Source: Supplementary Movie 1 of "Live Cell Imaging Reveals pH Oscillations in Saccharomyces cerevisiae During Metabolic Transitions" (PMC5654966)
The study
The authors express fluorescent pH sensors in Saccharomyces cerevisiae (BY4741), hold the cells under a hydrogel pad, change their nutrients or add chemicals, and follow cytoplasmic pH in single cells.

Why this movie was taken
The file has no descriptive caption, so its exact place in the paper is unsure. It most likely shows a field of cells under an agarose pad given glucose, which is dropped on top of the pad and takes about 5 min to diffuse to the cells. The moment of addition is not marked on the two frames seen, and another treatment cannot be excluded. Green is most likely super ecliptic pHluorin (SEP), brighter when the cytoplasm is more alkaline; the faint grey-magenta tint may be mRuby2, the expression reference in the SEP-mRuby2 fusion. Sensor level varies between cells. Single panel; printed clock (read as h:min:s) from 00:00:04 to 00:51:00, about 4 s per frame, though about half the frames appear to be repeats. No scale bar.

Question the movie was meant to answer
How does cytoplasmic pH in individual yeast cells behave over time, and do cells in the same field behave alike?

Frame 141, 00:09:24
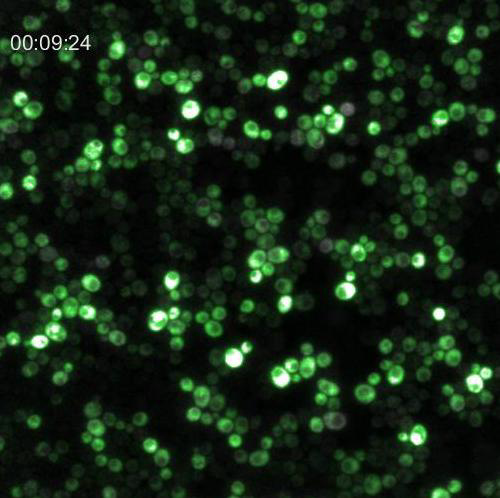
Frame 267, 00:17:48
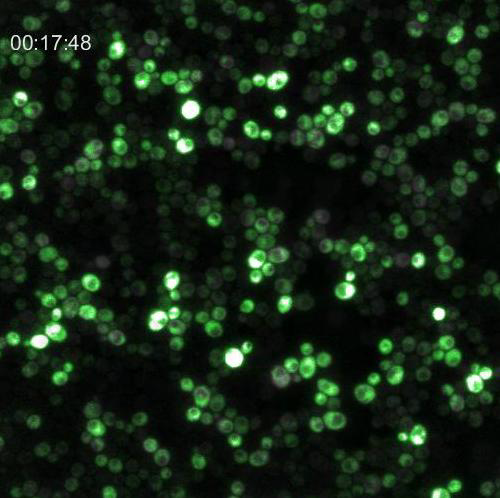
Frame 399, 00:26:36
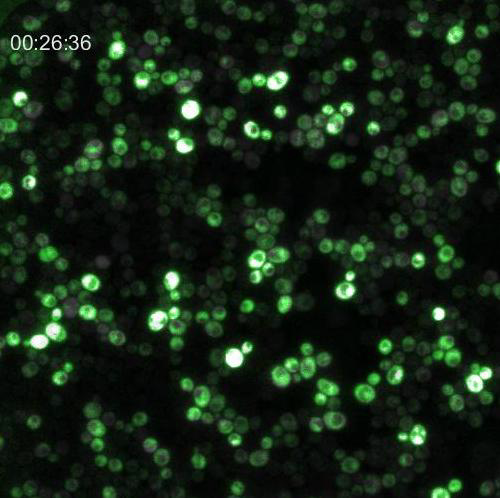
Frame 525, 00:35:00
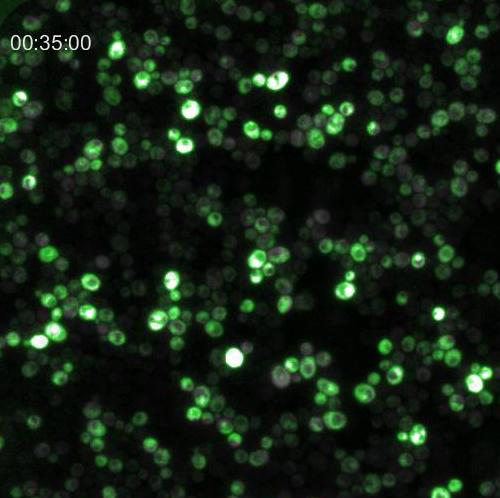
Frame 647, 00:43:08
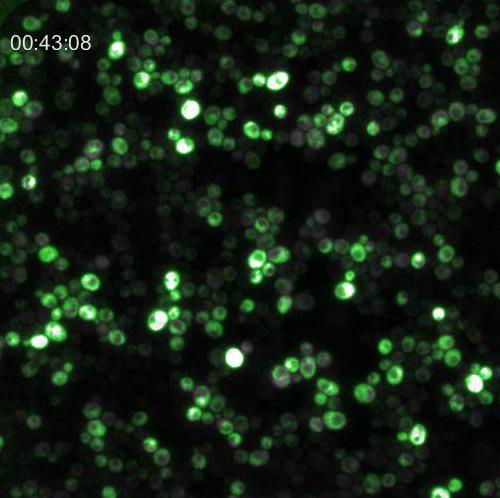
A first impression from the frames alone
Single cells run repeated, reversible cytoplasmic pH oscillations without a common phase. Seen: from about 4 to 6 min roughly a third of cells cycle, later about a sixth to a fifth. Periods are near 36 to 47 s, and the reference tint survives each trough. Touching neighbours can be opposite (00:35:00) or together (00:43:08), and the unequal periods explain this as drift rather than locking. Established: glycolytic oscillations have a similar period and can carry pH. Inference: metabolism drives the cycle here. A population average would hide nearly all of it. The background asks about heterogeneity but does not predict rhythm.

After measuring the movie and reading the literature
Yeast cells' inner pH cycles out of step
In about 70 to 140 of 407 yeast cells in one movie, depending on the time window, a pH-sensitive green signal rises and falls about every 40 seconds with no lasting common beat, which is the main result the source paper already reports.

Two limits first. No second movie exists, and the one in-movie test for a false rhythm, an independent red reference, cannot be run: the displayed red follows green in bright cells through colour clipping, and weakly even in dim ones. What the colour means and what drives it therefore rest on the paper.

The rhythm itself is plain. Of 407 cells, 112-117 cycle in the first quarter hour and 68-80 later, with a typical period falling from 45 s to about 37-38 s. Shuffled traces give none. The early count depends on threshold (18-39%); the late one is steadier at 15-19%. The end cell cycles nearly throughout; its oval neighbour stops near 15 min and restarts near 28 min; the elongated cell stops near 22 min. Clear restarting is rare by a strict rule, 7 of 407 cells.

Neighbours are not locked. The end and oval cells are opposite at 00:35:00, nearly together at 00:43:08, and slip a full cycle every 3.5 min. Of touching oscillating pairs, 16 of 18, then 9 of 10 and 9 of 10, drift by at least half a cycle. 'Without a common phase' needs narrowing, though. Early coherence is low but above chance, marginally so at 8-24 min, and at chance only late. A shared glucose arrival could explain this (inference): the paper's start times cluster near 300-500 s. Touching pairs also have a slight positive correlation (0.05-0.13), which light spill and mother-bud pairs could produce; I did not separate these.

Stage drift is at most 0.1 px, and a lamp or focus rhythm could not make touching cells slip apart. The average over all cells varies by only 1.2-1.6%, against about 14-15% in single oscillators, so a bulk reading would miss most of it.

The paper supplies the meaning. Three other pH indicators oscillate, NADH cycles with pH, Pma1 inhibitors stop the cycles, and an isolated cell oscillates. It states and plots unsynchronised adjacent cells, changing frequency, and stop and restart. The authors call the oscillation glycolytic but argue that pH drives NADH; the movie cannot decide that direction.

Nearest independent work is PMC3439430, which showed desynchronised single-cell NADH oscillations, also in S. cerevisiae; PMC7661732 describes partly synchronised ones. The observation is confirmed and the interpretation supported, but it is the paper's own headline, and nothing substantive is left as new.

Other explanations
Focus, stage or lamp rhythm, about 1%: needs a common phase; touching pairs slip and drift is at most 0.1 px. The proper test, an independent red reference, cannot be run because the displayed red is contaminated. Aliasing at 8 s, about 1%: the paper images every 2 s, finds 45 s and shows the slow cycle at 10 Hz. Compression, under 1% for bright cells; it may add or hide cycles in dim cells, so percentages are approximate. Sensor photophysics, about 2%: pHluorin, pHuji, SNARF and NADH also cycle. Partial coupling of neighbours or a shared glucose onset, as an addition to the main reading, about 20% for onset-driven early coherence and about 5% for true cell-cell coupling: order parameter and pair correlation are slightly raised, but light spill, mother-bud pairs (in phase in Fig. S5) and split cells were not removed. Peroxide-type slow cycle: excluded, period 416 s (Fig. 6).

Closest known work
PMC5654966 (source, opened): same finding with controls; nothing substantive is left as new. PMC3439430 (Weber 2012, opened in passages): nearest independent paper; desynchronised single-cell NADH oscillations in immobilised S. carlsbergensis and S. cerevisiae with a quiet population signal; differs in signal (NADH) and in being density-dependent. PMC7661732 (2020, opened in passages): asynchronous then partly synchronous cells, periods 33-50 s, NADH; relevant to the weak early coherence here. PMC4371117 (Gustavsson 2015, opened in passages): single cells entrained by periodic perturbation; differs in external forcing.

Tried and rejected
Red as an independent reference: rejected. Red as a fixed baseline image: suggested by start G/R CV of 4.3%, r 0.996 and no bleaching, but not supported by pixels: early and late red correlate only 0.78-0.81 in dim areas, no better clearly than green at 0.75-0.86; left open. Drift on red alone: replaced by green. Half-green, half-grey cells: halves correlate 0.95 in the median (10th percentile 0.85, n 94), no sign of an intracellular wave. Complete absence of common phase: narrowed, because early coherence exceeds surrogates. Repeated intermediate frames: not testable, only odd frames decoded.

